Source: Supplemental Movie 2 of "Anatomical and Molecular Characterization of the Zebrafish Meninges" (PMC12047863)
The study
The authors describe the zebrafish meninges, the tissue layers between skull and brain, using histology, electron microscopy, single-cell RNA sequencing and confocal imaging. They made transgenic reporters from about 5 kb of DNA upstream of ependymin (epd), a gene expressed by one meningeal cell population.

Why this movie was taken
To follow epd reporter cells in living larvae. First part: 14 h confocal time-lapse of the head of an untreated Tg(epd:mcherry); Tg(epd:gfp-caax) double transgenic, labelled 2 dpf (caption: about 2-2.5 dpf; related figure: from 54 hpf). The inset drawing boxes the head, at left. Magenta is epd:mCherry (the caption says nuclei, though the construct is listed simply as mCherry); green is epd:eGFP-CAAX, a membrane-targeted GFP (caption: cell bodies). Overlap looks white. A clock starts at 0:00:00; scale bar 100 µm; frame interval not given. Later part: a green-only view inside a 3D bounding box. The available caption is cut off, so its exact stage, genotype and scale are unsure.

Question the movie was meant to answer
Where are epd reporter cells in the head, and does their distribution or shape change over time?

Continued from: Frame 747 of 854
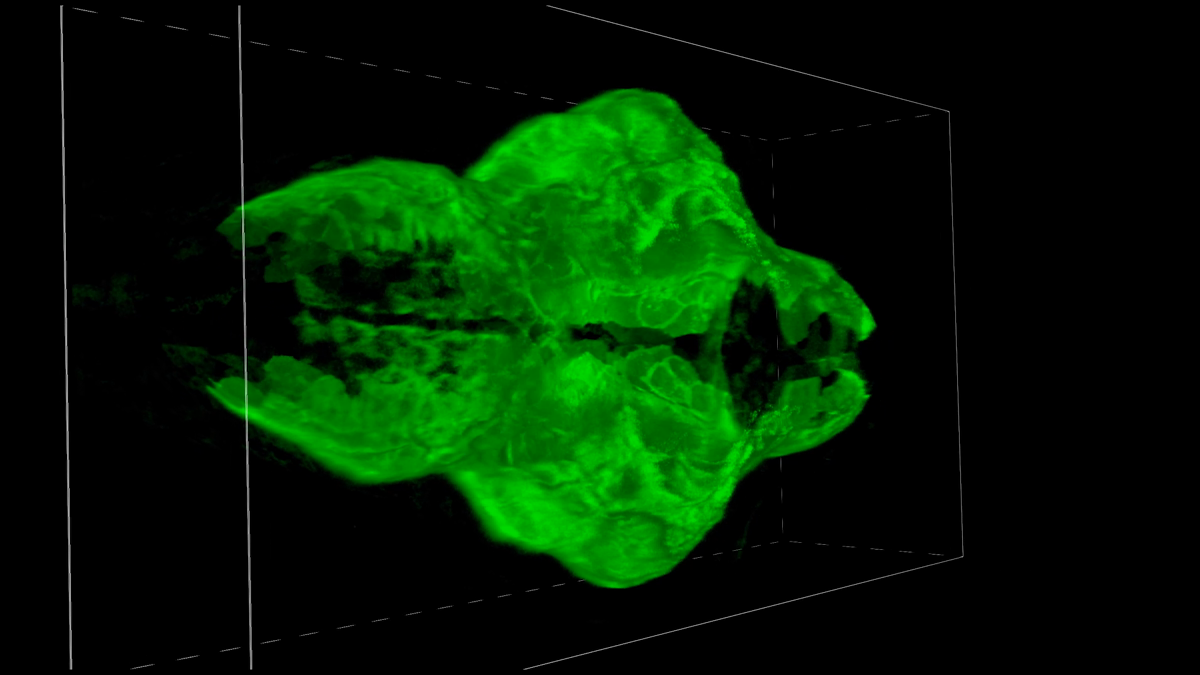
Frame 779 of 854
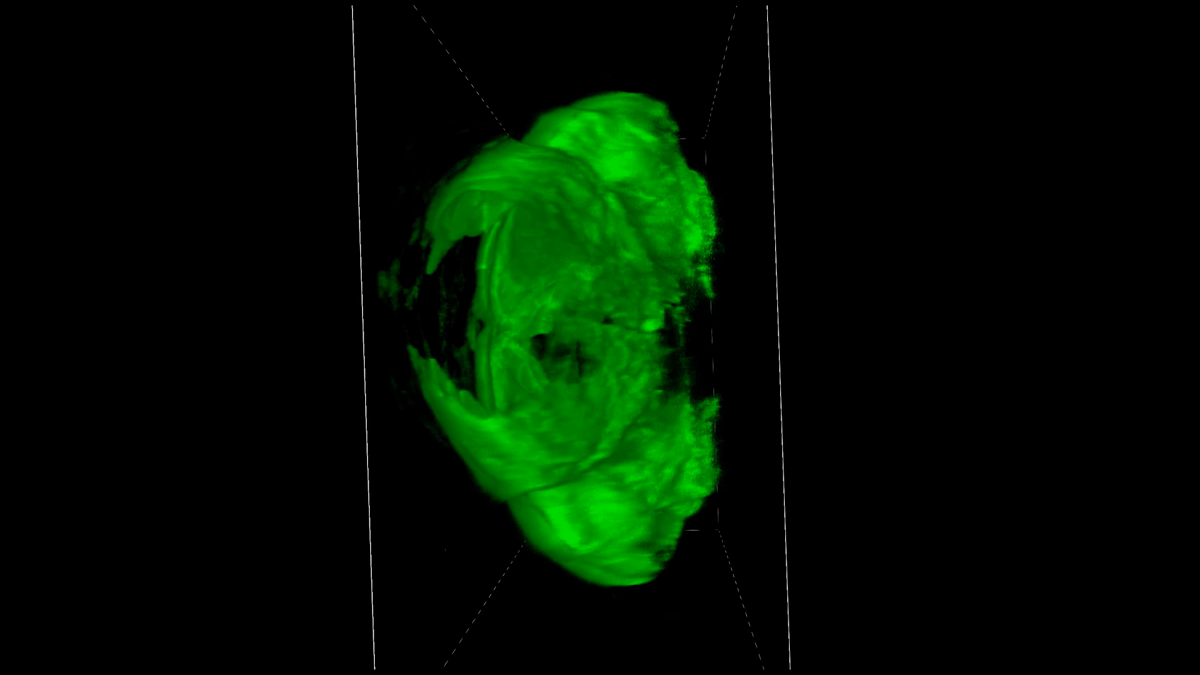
The epd-expressing meninges do not change here. The fixed volume turns to look forward from behind, stacking hindbrain flanks, roof and tectum along one line of sight. GFP-CAAX signal appears to form an arched wall behind the tectum, but an overlap of nearer and more distant parts of the shell would look the same, so a transverse wall is not shown. Its dorsal rim resolves into two thin, parallel bright lines running from side to side. These may be the converging groove lines seen nearly edge-on, or the groove and the rear edge of the sheet behind it; a fold or a vessel-associated seam would also fit, and GFP cannot separate them.

The lacy hindbrain signal slides forward and merges with the apparent wall as the turn proceeds, so the dorsal gap behind it reads as clear darkness between scalloped flank edges. That again places the lacy signal below the rim. The dim patch inside the arch is probably the brain-filled hollow.

The ragged deep margins on both sides line up close to the floor of the imaged volume, strengthening the view that the ventral edge is an imaging limit rather than where the cells stop.

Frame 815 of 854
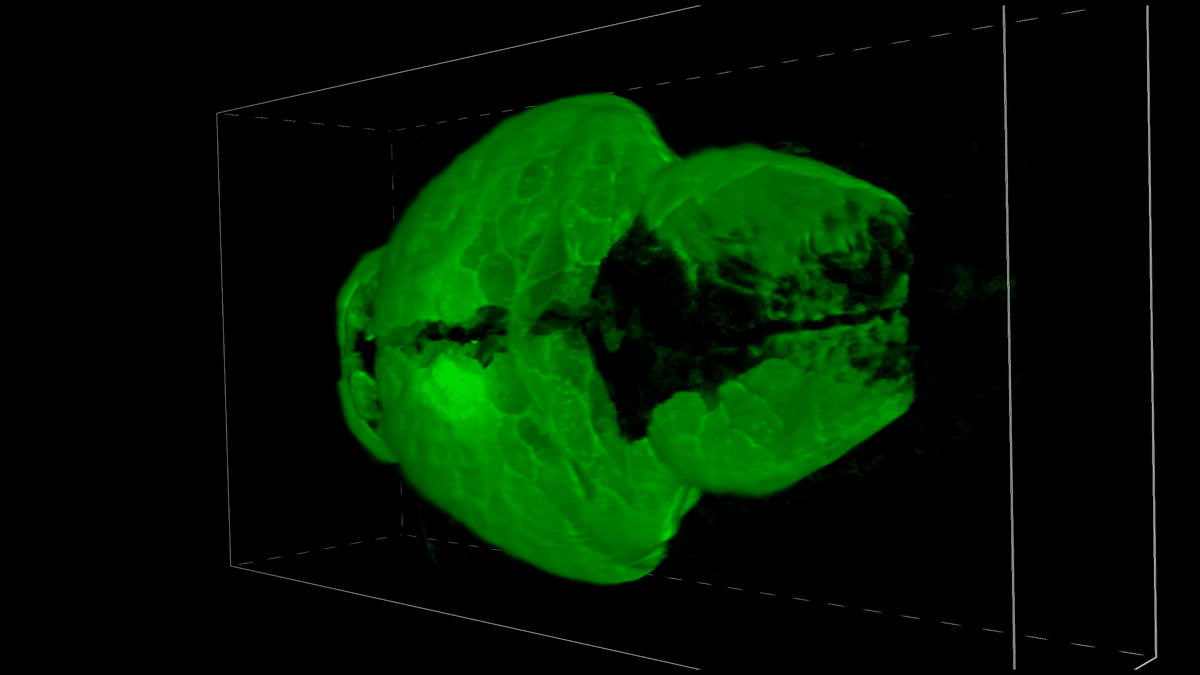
The epd-expressing meninges do not change here. As the fixed volume turns from a rear view to a dorsal-rear one, the apparent wall behind the tectum opens into a ring around a large hollow, showing flanks and roof that had overlapped along the line of sight. The gap behind the tectum then opens into a clear diamond. Its front edge is the GFP-CAAX-labelled sheet over the probable cerebellum, and its sides are the scalloped hindbrain flanks. This shape fits the fourth ventricle, whose roof in other work is a thin epithelium, so epd cells may largely stop at its rim, though pigment or weak expression could also darken it.

Granular specks appear on both sides inside the gap, then slip under its front edge, confirming that they are paired and deep. Toward the rear, lacy sheets from the two sides nearly meet at a narrow midline slit, so some cells may line the lower hindbrain.

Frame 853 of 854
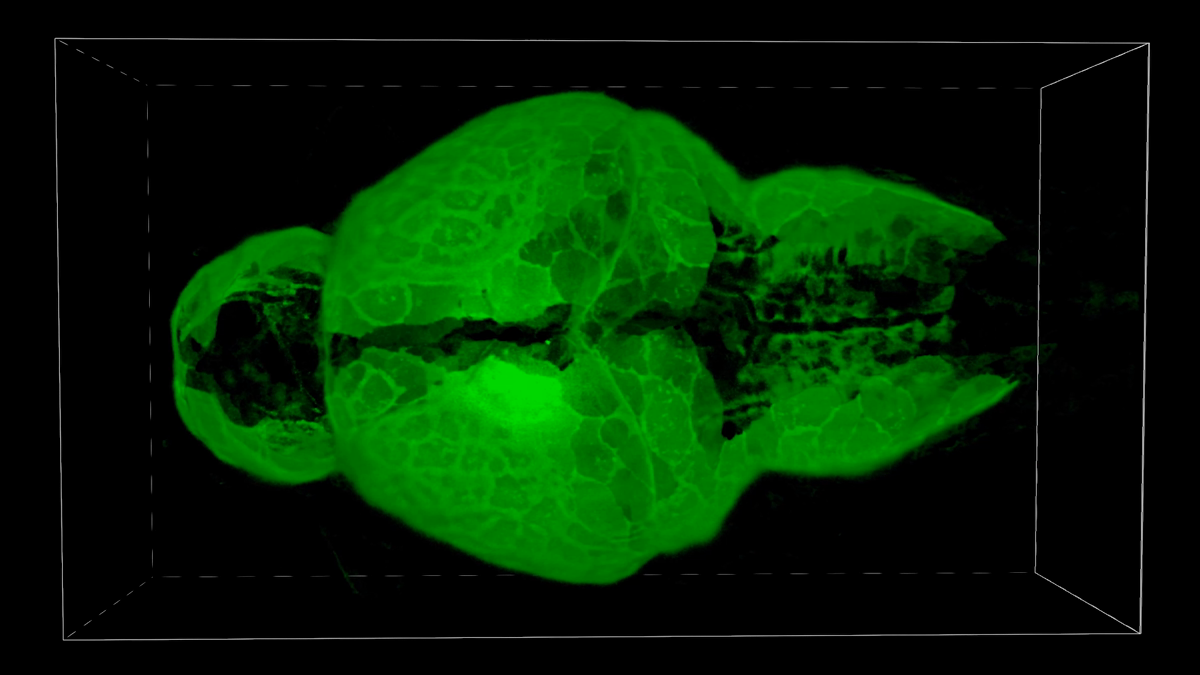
The epd-expressing meninges do not change here. The fixed volume returns to a dorsal view, giving a final map of a broad envelope that is interrupted mainly along the dorsal midline. GFP-CAAX-labelled sheet curves around the forebrain's front with only a shallow notch. This supports cells bridging there while the roof stays open, with granular specks along both inner sides and faint filaments across the opening, possibly vessel-associated. The tectal cleft stays dark, with dim ledges along its edges, and labelled tissue crosses at the groove behind it.

One earlier reading needs correcting: the clear diamond behind the tectum shrinks as the cerebellar edge swings over it and lacy signal fills the view, so its shape was largely set by the oblique angle. An open fourth-ventricle roof remains plausible.

Together, the movie shows epd cells rounding and dividing within a largely stable territory at about 2 dpf, while the sheet broadens beside the dorsal groove and comes to line a vessel-like channel, and flat cells covering much of the brain at 5 dpf. How hindbrain cover expands is not shown.

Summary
The epd-expressing meninges form a thin sheet of flat cells over the larval brain. Ependymin is known from other fish work as a secreted glycoprotein of brain fluid. At 0:00 (2 dpf), reporter cells already cover much of the midbrain, with strong signal at the probable midbrain–hindbrain groove and sparse labelling over the hindbrain. Over about 14 hours that territory is largely stable, with one clear local change: at the dorsal end of the groove the sheet's rear edge moves from about 27 to nearly 70 µm behind the groove line, mostly in the first five hours. Three cells round up. One is a daughter pair at 0:37 and flat by 1:37; another divides between 6:44 and 7:26; a third rounds at 8:35–8:59 and re-spreads without a resolved pair. GFP-CAAX rises about threefold in displayed signal over the front of the tectum, probably through reporter accumulation, while mCherry changes much less. By 11–14 h, cells sharply line a dark, branching, vessel-like channel there. A separate, static 5 dpf volume shows broad polygonal cells enclosing forebrain, tectum and hindbrain flanks. Its rotation reveals anatomy, not change.

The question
The movie answers this partly. Location is clear: epd reporter cells lie over the midbrain, along the groove and in a posterior patch at 2 dpf (frame 1), and over most dorsal and lateral brain surfaces at 5 dpf (frames 329–853). Distribution changes modestly: the sheet broadens beside the dorsal groove and the hindbrain gap stays open. Shape changes more, as cells round, divide, re-flatten and line the channel (frames 113, 223, 257). Hindbrain cover is broader at 5 dpf, but this is a separate recording, so the route of expansion is unseen. Ventral cover is unresolved because the deep margins probably mark an imaging limit (frame 651).

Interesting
First, the sheet seems to stay largely continuous while its cells divide, suggesting growth from within. I am confident of two divisions and less sure of the third; widening time points could hide more. None shows that division drives the broadening. Photoconverting small groups of cells, with a nuclear marker and an S-phase block, would test this.

Second, the sheet appears to mould around vascular tissue. It lines the channel at the front of the tectum (frame 257), and curved bands arc over each tectal lobe at 5 dpf (frame 465). Other work finds epd-positive cells enwrapping meningeal vessels and gathering round paired loops of mural lymphatic endothelial cells (PMC11220022). Confidence is moderate; blood-endothelial and lymphatic reporters in the same fish would settle it. The paired granular strands deeper in the midbrain are less certain and could be a depth artefact or autofluorescence.

Third, labelled cover breaks along the dorsal midline, with large, scalloped-edged cells beside the hindbrain gap (frame 853). The sheet may stop at the fourth-ventricle rim, or another cell type may fill the gap. I am moderately confident in the gaps, less in their cause. Pigment-free larvae, epd in situ hybridisation and electron microscopy could separate true absence from weak expression or shadowing.

